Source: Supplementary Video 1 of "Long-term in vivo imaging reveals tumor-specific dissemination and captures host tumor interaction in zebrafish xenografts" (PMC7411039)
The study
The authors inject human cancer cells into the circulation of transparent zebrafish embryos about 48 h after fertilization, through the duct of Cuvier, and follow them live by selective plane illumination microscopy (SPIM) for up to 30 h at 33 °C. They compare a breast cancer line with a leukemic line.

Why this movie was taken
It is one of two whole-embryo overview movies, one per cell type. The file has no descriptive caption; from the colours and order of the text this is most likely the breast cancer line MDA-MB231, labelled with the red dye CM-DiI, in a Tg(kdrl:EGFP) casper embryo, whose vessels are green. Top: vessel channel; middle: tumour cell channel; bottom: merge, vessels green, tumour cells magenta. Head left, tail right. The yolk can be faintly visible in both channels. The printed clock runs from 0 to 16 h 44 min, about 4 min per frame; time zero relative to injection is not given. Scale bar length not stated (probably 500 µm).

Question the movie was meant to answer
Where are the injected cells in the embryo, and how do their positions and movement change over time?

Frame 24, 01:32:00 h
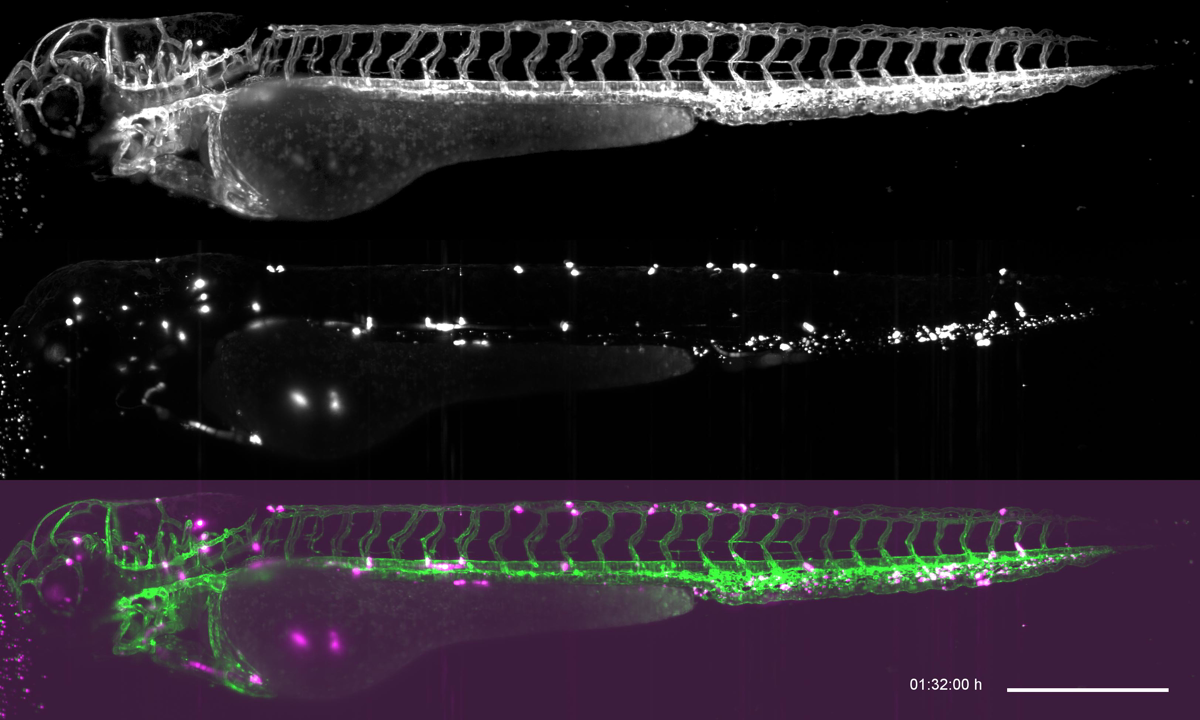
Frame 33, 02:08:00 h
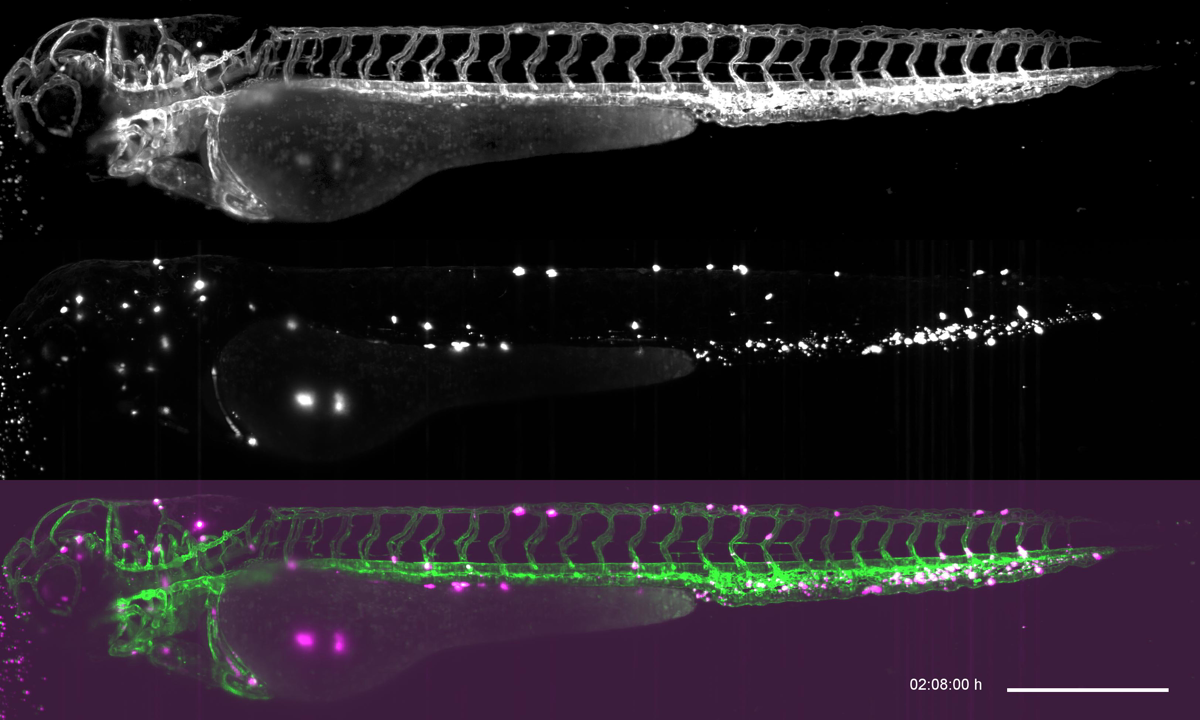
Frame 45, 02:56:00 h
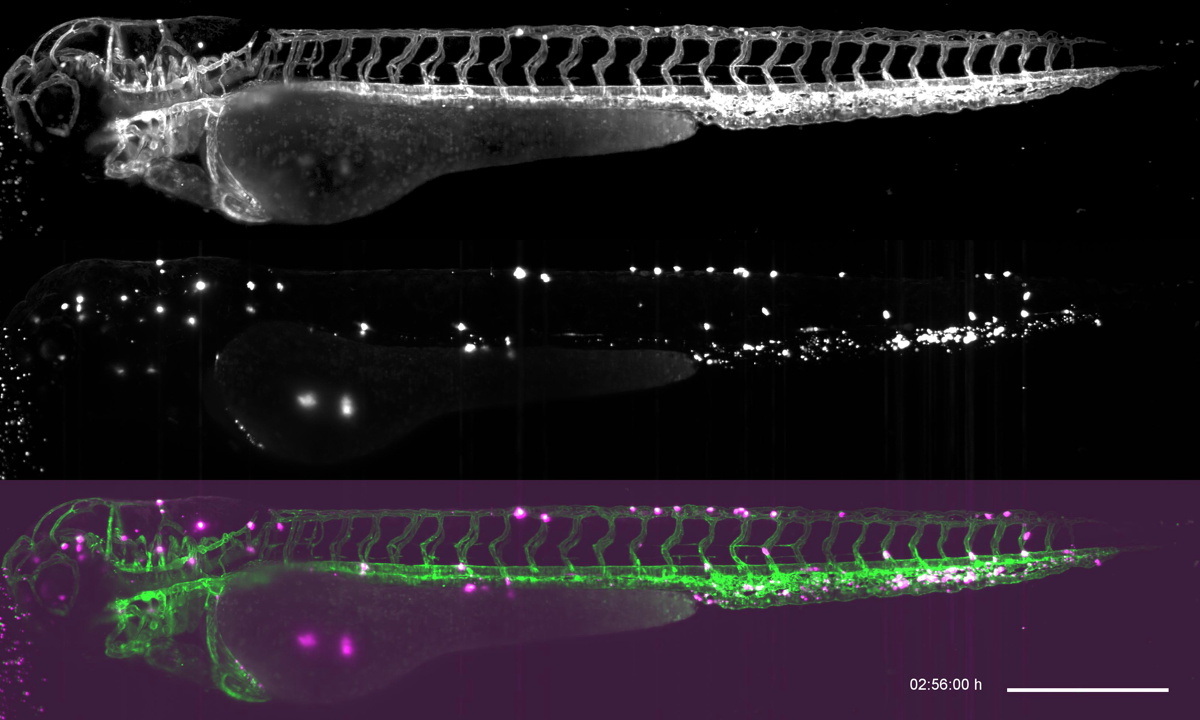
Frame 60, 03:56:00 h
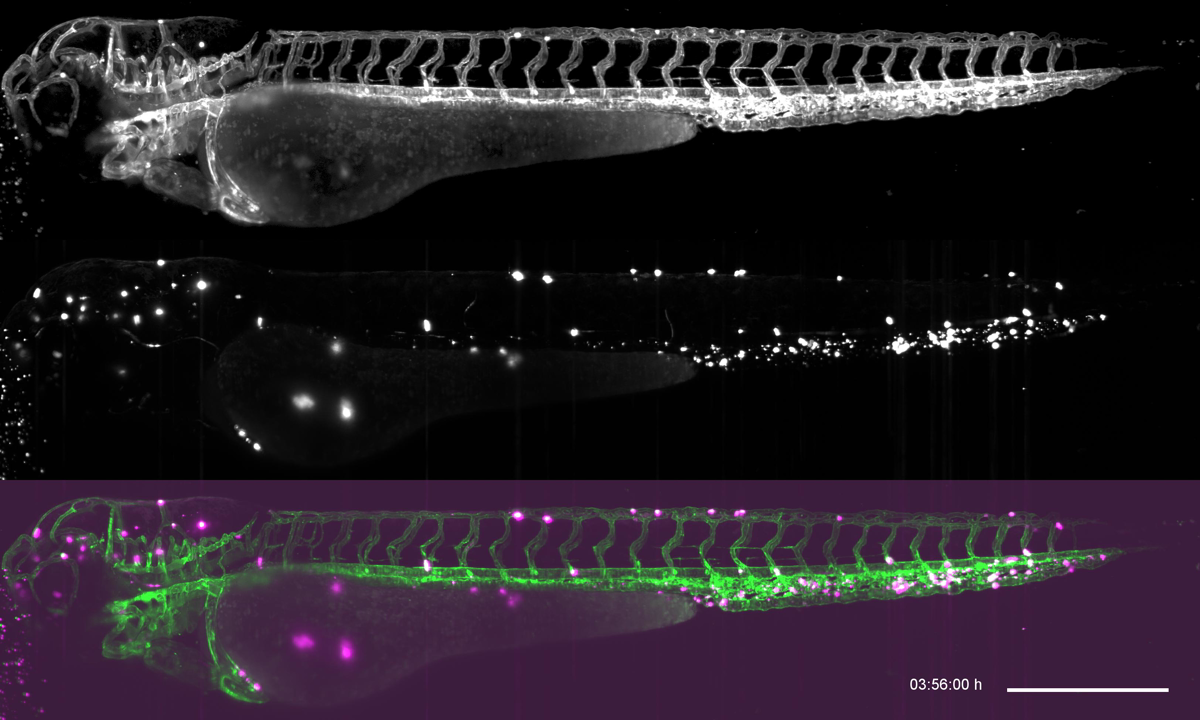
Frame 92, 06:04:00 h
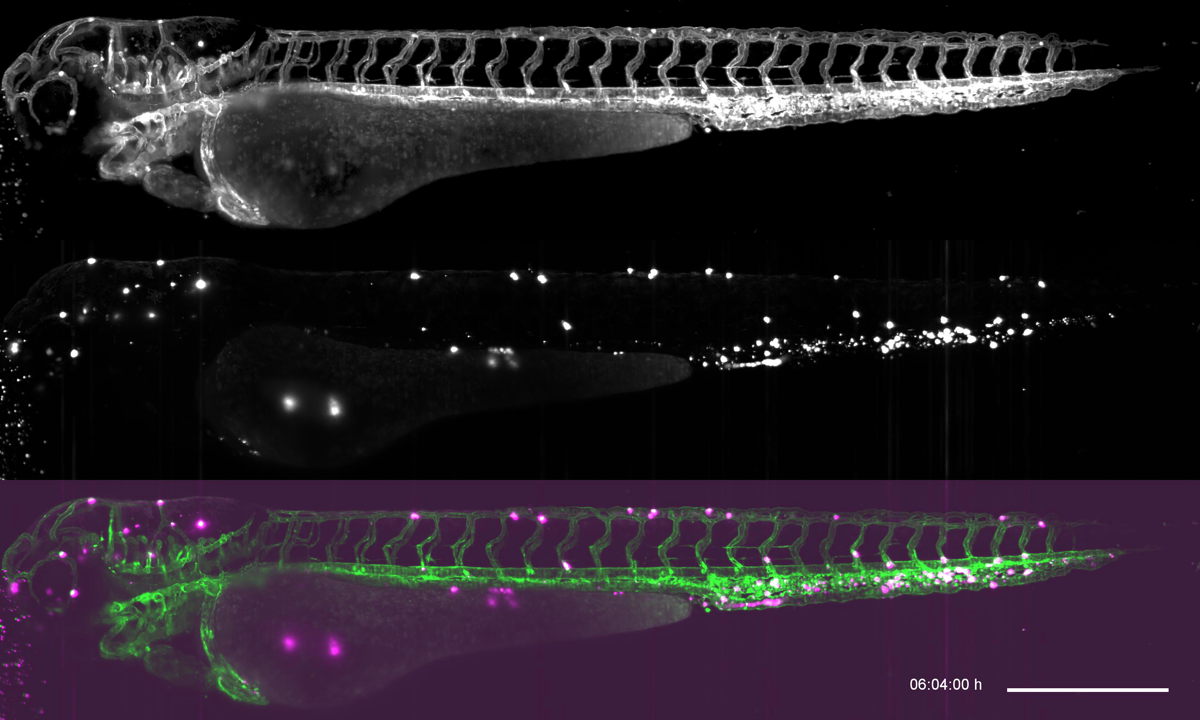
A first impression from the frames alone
The same vessel positions empty and are refilled, suggesting fixed trap sites. Seen: a dorsal-vessel site was empty at 1:12 and filled by 1:20. Another emptied by 14:56 and was reoccupied by 16:24. A site behind the head emptied at 7:16 and was refilled by 7:24. An anterior dorsal site was also briefly refilled twice. Inference: local lumen shape, junctions, opposing flows or a changed endothelial patch may make particular points sticky regardless of which cell arrives. Chance reuse in a crowded vessel is the null explanation and has not been tested.

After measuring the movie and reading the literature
Leukaemia cells reuse stops at artery branch mouths
In one live zebrafish embryo, 45 of 72 stops made by human leukaemia cells along the roof of the main artery were at a place where a stop had been made before, about twice what chance placement gives, and most stops lay where side vessels branch off; why they stop there was not tested.

What is missing comes first. Flow, lumen width and beads could not be measured, so the cause of the stops is untested. Only one refill, in the dorsal vessel, was shown to be by a different cell.

The first reader saw stopping places empty and fill again. That is there. After aligning every frame to the vessels, three of the four cited events could be located: the late mid-trunk site (frames 209-222, then 246-251), the anterior site at x~408, occupied six times with clear gaps, and the site behind the head. At x~706 a cell left after frame 103, the departed cell's new place was still held, and a newcomer appeared within about a pixel of the old spot at frame 134. Elsewhere the same cell may have come back.

Chance was then tested. On the aortic roof 45 of 72 stops of three frames or more reused a place, against about 22 when stops were jittered locally (maximum 31 in 1,000 draws). On the dorsal vessel it was 27 of 64 against 17, borderline when one-frame stops are added.

Much of the aortic reuse is a preference for branch roots: 91% of 239 stops lie at the root of an intersegmental vessel, 47% expected. When stops keep that preference but branches are shuffled, 37 of 72 would still be reused, against 47 counted by that test; for stays of ten frames or more there is no clear excess. So a general branch preference is firm in this embryo, and special individual roots are only suggested. Root counts differ widely, but one low-count root was simply held by one cell for 74 frames.

The likeliest cause is mechanical holding at a narrow mouth. Against a pure size trap, small fragments and streaks are partly aligned too, and neither a venous proxy nor shaft occupancy predicted root use. Dorsal-vessel sites do not follow branch spacing and stay unexplained.

The breast-cell movie, one embryo, shows the same direction: 30 of 59 against about 18, with weaker alignment per stop and heavy drift.

The supplement shows this movie is leukaemic cells, not breast cells. Figure 1a shows cells in a row at the roots without comment. Reuse was not found in the text read; Figure 6d and most of Methods were not inspected. Size trapping in intersegmental vessels is known for yeast (PMC9022829), and flow-set arrest regions for tumour cells (PMC8222393). What remains new is the turnover at individual aortic mouths.

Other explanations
1) Chance reuse in a crowded vessel. Aorta: rejected (45 of 72 against a maximum of 31 in 1000 draws), <5%. DLAV: unlikely for stays >=3 frames (p 0.002-0.005) but borderline with one-frame stops (p 0.02-0.07), about 15%.
2) Reuse is only branch preference, with no special individual sites. This explains most of the aortic excess: 36.9 of the 47 expected from branch phase alone. A remaining excess is beyond all 500 draws for stays >=3 frames, but not for stays >=10 frames. About 35%.
3) The same cell leaves and returns. Excluded in 1 event (DLAV x~706). Not excluded at x~408 (frames 137-138), behind the head (stray blob at frame 110), or for any aortic event. About 30% of events; the place would still be preferred.
4) Sticky or altered endothelium. No evidence for or against in the pixels; about 15%, mainly for DLAV.
5) Artefact: drift, broken tracks, left and right vessels overlapping in projection, so that one site may be two mouths. Cited sites were checked empty between fills. About 5-10%; it affects exact counts more than the root alignment.

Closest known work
Nearest: PMC9022829 (opened, passages): yeast cells almost exclusively trapped in narrow intersegmental and brain vessels of zebrafish, size dependent; 4.5 µm beads were in 13.6% of vessels against 89.0% for live cells. Same: lodging in these vessels. Left as new here: human leukaemic cells stopping at the aortic mouths, leaving, and the mouth being occupied again.
PMC8222393 (opened, passages): tumour cells in 48 hpf zebrafish; flow-permissive regions for arrest, most cells stopping in the arterio-venous junction. Same: place of arrest is set by vessel region. Differs: regional hotspot and extravasation; no turnover at segmental mouths in the passages read.
PMC7411039 (source, opened to 36,000 characters): same movie; dissemination, speed, sticking in small vessels; no reuse.
PMC13197843, PMC11042361 (openings in search results only): tumour cells in capillary-sized bifurcations of microfluidic devices.

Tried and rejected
Regular beat at root x~422: intervals 3 to 18 frames, CV 0.54, so no rhythm. Shaft occupancy (rho 0.19, p 0.42) and venous proxy (rho 0.12, p 0.61) do not predict root use. DLAV locking to segmental spacing: none. Aortic stays >=10 frames: not clear of the branch-shuffling null. Earlier listing of x=856 as little used withdrawn: it held one cell for 74 frames. Small fragments and streaks are partly aligned with roots, against a pure cell-size trap. Duplicate frames: none. Frames after about 232 left out of the statistics, because tail registration fails there. Not run: flow, lumen width, bead control, different-cell test in the aorta.

